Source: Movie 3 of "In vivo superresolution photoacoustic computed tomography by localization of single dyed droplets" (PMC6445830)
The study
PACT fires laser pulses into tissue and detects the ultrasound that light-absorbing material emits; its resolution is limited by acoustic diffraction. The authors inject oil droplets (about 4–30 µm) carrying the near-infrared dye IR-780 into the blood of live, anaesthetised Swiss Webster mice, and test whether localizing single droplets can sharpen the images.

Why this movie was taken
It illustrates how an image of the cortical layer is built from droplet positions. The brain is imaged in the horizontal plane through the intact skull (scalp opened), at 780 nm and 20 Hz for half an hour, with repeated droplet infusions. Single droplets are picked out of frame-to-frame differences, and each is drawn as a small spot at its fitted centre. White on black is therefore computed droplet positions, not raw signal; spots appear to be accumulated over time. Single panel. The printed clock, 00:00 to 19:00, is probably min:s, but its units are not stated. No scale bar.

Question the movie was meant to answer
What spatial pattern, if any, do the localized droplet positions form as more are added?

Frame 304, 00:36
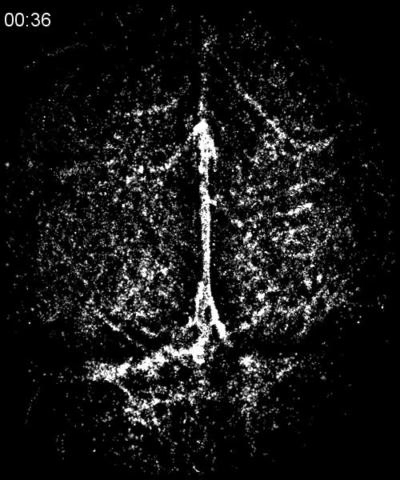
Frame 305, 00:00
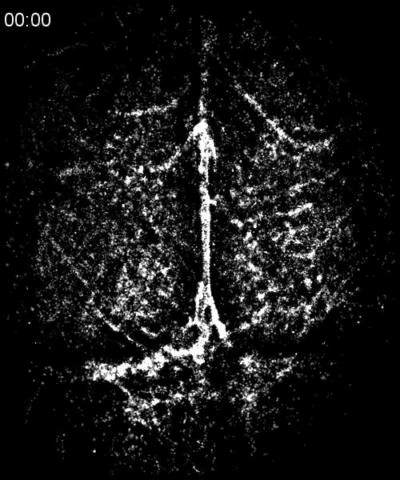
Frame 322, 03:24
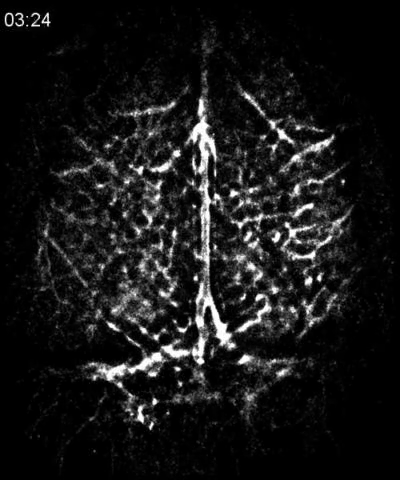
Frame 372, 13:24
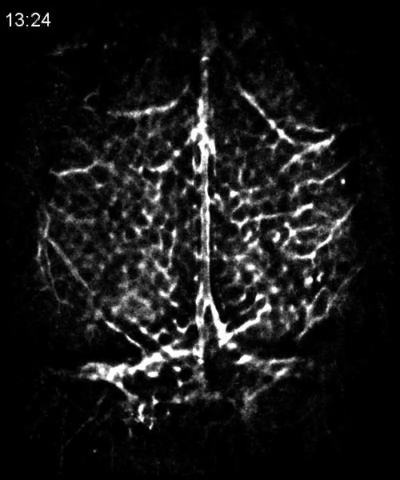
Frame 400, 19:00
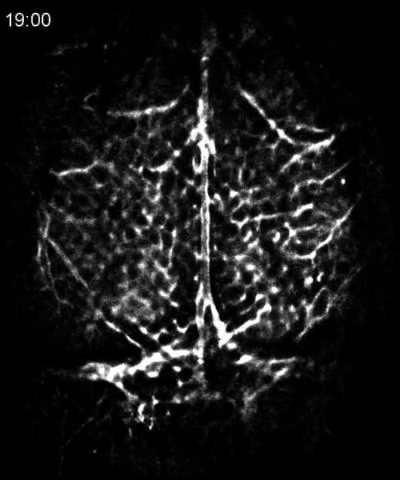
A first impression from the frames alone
Droplets map two edge streams in the sagittal sinus, and the short-arm-side stream runs on into that arm. Seen: once many passages are pooled, the sinus shows two bright rails with a dimmer core. The rail on the short arm's side continues smoothly into the short arm, and the other runs down to the head of the longer arm. Established: blood entering a large vein from side branches can stay in separate laminar streams, and a filled round lumen seen in projection should be densest along its centre. Inference: droplets may stay in the streams that brought them in, so each arm would drain mainly one side's tributaries. Other explanations are two parallel vessels, large droplets pushed to the wall, fast central droplets missed by frame differencing, or a fitting bias inside a wide absorber.

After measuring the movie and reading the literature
Hollow sagittal sinus, already reported as an artefact
Accumulated droplet positions draw the mouse brain's main midline vein as two lines with a dimmer core, but the authors already report this as an artefact, and the pixels do not pair each line with its own outflow branch.

The deciding test of the stream idea, following single droplets across the vein to their exit arm, could not be run: at 20 Hz my substitute did not clearly link sinus and arm events, so its null result carries no weight.

What is seen, in one sinus of one movie, is a large midline vein drawn as two bright lines with a dimmer core. In frame 400, 7 of 8 sections of the middle reach are double-peaked, and 10 of 13 rows dip on both sides, against 3 of 13 in a uniformly filled tube of similar graininess. The lines are about 130-165 um apart, close to one acoustic resolution cell. They are not purely a late feature: 7-8 of 13 rows already dip in early, sparse frames.

The finer claim fails. Below y 257 only 5 of 9 rows show two lines. The left line fades to about 40-67 above the fork. The right line continues into the short right arm but also joins the left arm through an inner limb, visible in Fig. 4b. The left arm is itself double in 4 of 5 sections. There is no one-line, one-arm pairing.

In Movie 2 the raw frames give a weak two-cluster pattern in the middle sinus and one lane just above the fork.

The source paper already names the hollow sinus and calls it an artefact of fast axial flow. In simulation with the published rules, sparse droplets in a uniform tube gave filled or centre-bright profiles, against the stated reason. Crowding at 10-15 per mm (3 of 3 runs), or outright loss of fast droplets, gave hollow ones. So a uniform tube can produce rails, which meets the reader's refuting condition, though only at crowding above the stated average or with a tracking loss the Methods do not describe. Overlap losses in large vessels are known in ultrasound localization (PMC8940524).

One count goes against a general wide-vessel artefact: the right arm (0 of 7 sections) and left transverse sinus (0 of 6), of similar width, show no rails, although their cores are near the display ceiling. With the asymmetry, this keeps overlapping vessels or a dominant lane open, and I lowered the artefact explanation to about 55%. Cause is untested.

Verdict: hollowness confirmed and already in the source paper; stream-to-arm reading not supported; low interest. Supplementary S2, S5 and S6 images could not be displayed.

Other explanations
1. Overlapping vessels or a dominant lane at another depth (about 30%). For: unequal rails; left rail breaks above the fork; no rails in similar-width neighbours; the paper suggests overlap because upper and lower sinus droplets move oppositely. Against: the blood image has one peak about 230 um wide, which 150 um resolution cannot split. Needs depth-resolved imaging; not available.
2. Persistent laminar streams sorted to arms (about 10%). For: laminar streams can stay apart (established); right rail runs smoothly into the right arm; absence of rails in the neighbours weakens the generic-artefact account. Against: right rail also joins the left arm; left rail interrupted; single lane above the fork in Movie 2. Event test: 62 right-arm and 46 left-arm events, lags -4 to +4, no side difference (smallest p 0.14), but coupling of sinus to arm events was not clearly above chance, so uninformative.
3. Large droplets at the wall (about 5%). Simulated wall-biased droplets do give rails; untested in data; symmetric, so does not explain the asymmetry.
4. Fixed-edge signal or display scaling. Static tube edges gave no localizations; saturation would hide a dip, not make one. Vessel pulsation untested.

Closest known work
PMC6445830 (opened, the source): nearest; same hollow sinus in the same data, called an artefact. Left over as new: only the asymmetry, the left-rail gap, the cross-link to the left arm, and the simulation showing which detection losses can hollow the profile; none establishes biology. PMC8940524 (matching passages opened): overlapping microbubbles in larger vessels become unlocalizable and are under-filled; same class of loss, other tracer, no two-rail claim. PMC6592909 (matching passages opened): commentary naming low frame rate as the main hurdle. PMC10995206 and PMC7138805: openings only. Narrow searches for separate streams in the mouse sagittal sinus found none.

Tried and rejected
Registering Movie 2 to Movie 3: r 0.35 with a scale inconsistent with the bars; same animal not assumed. Per-lane speed: correlations weak, next-frame steps no left/right difference, 29 and 24 pairs. First simulation had too few independent lanes; replaced. Exit-arm event test uninformative. Movie 1 as a filled-tube control failed. A first hollow count in the arms (7 of 8 right arm, 6 of 6 left arm, 5 of 6 left transverse sinus) did not require a dip inside one lumen and could respond to neighbouring structures; replaced by peak counting within the lumen (0 of 7, 4 of 5, 0 of 6), which finds the visible sinus rails in 7 of 8.

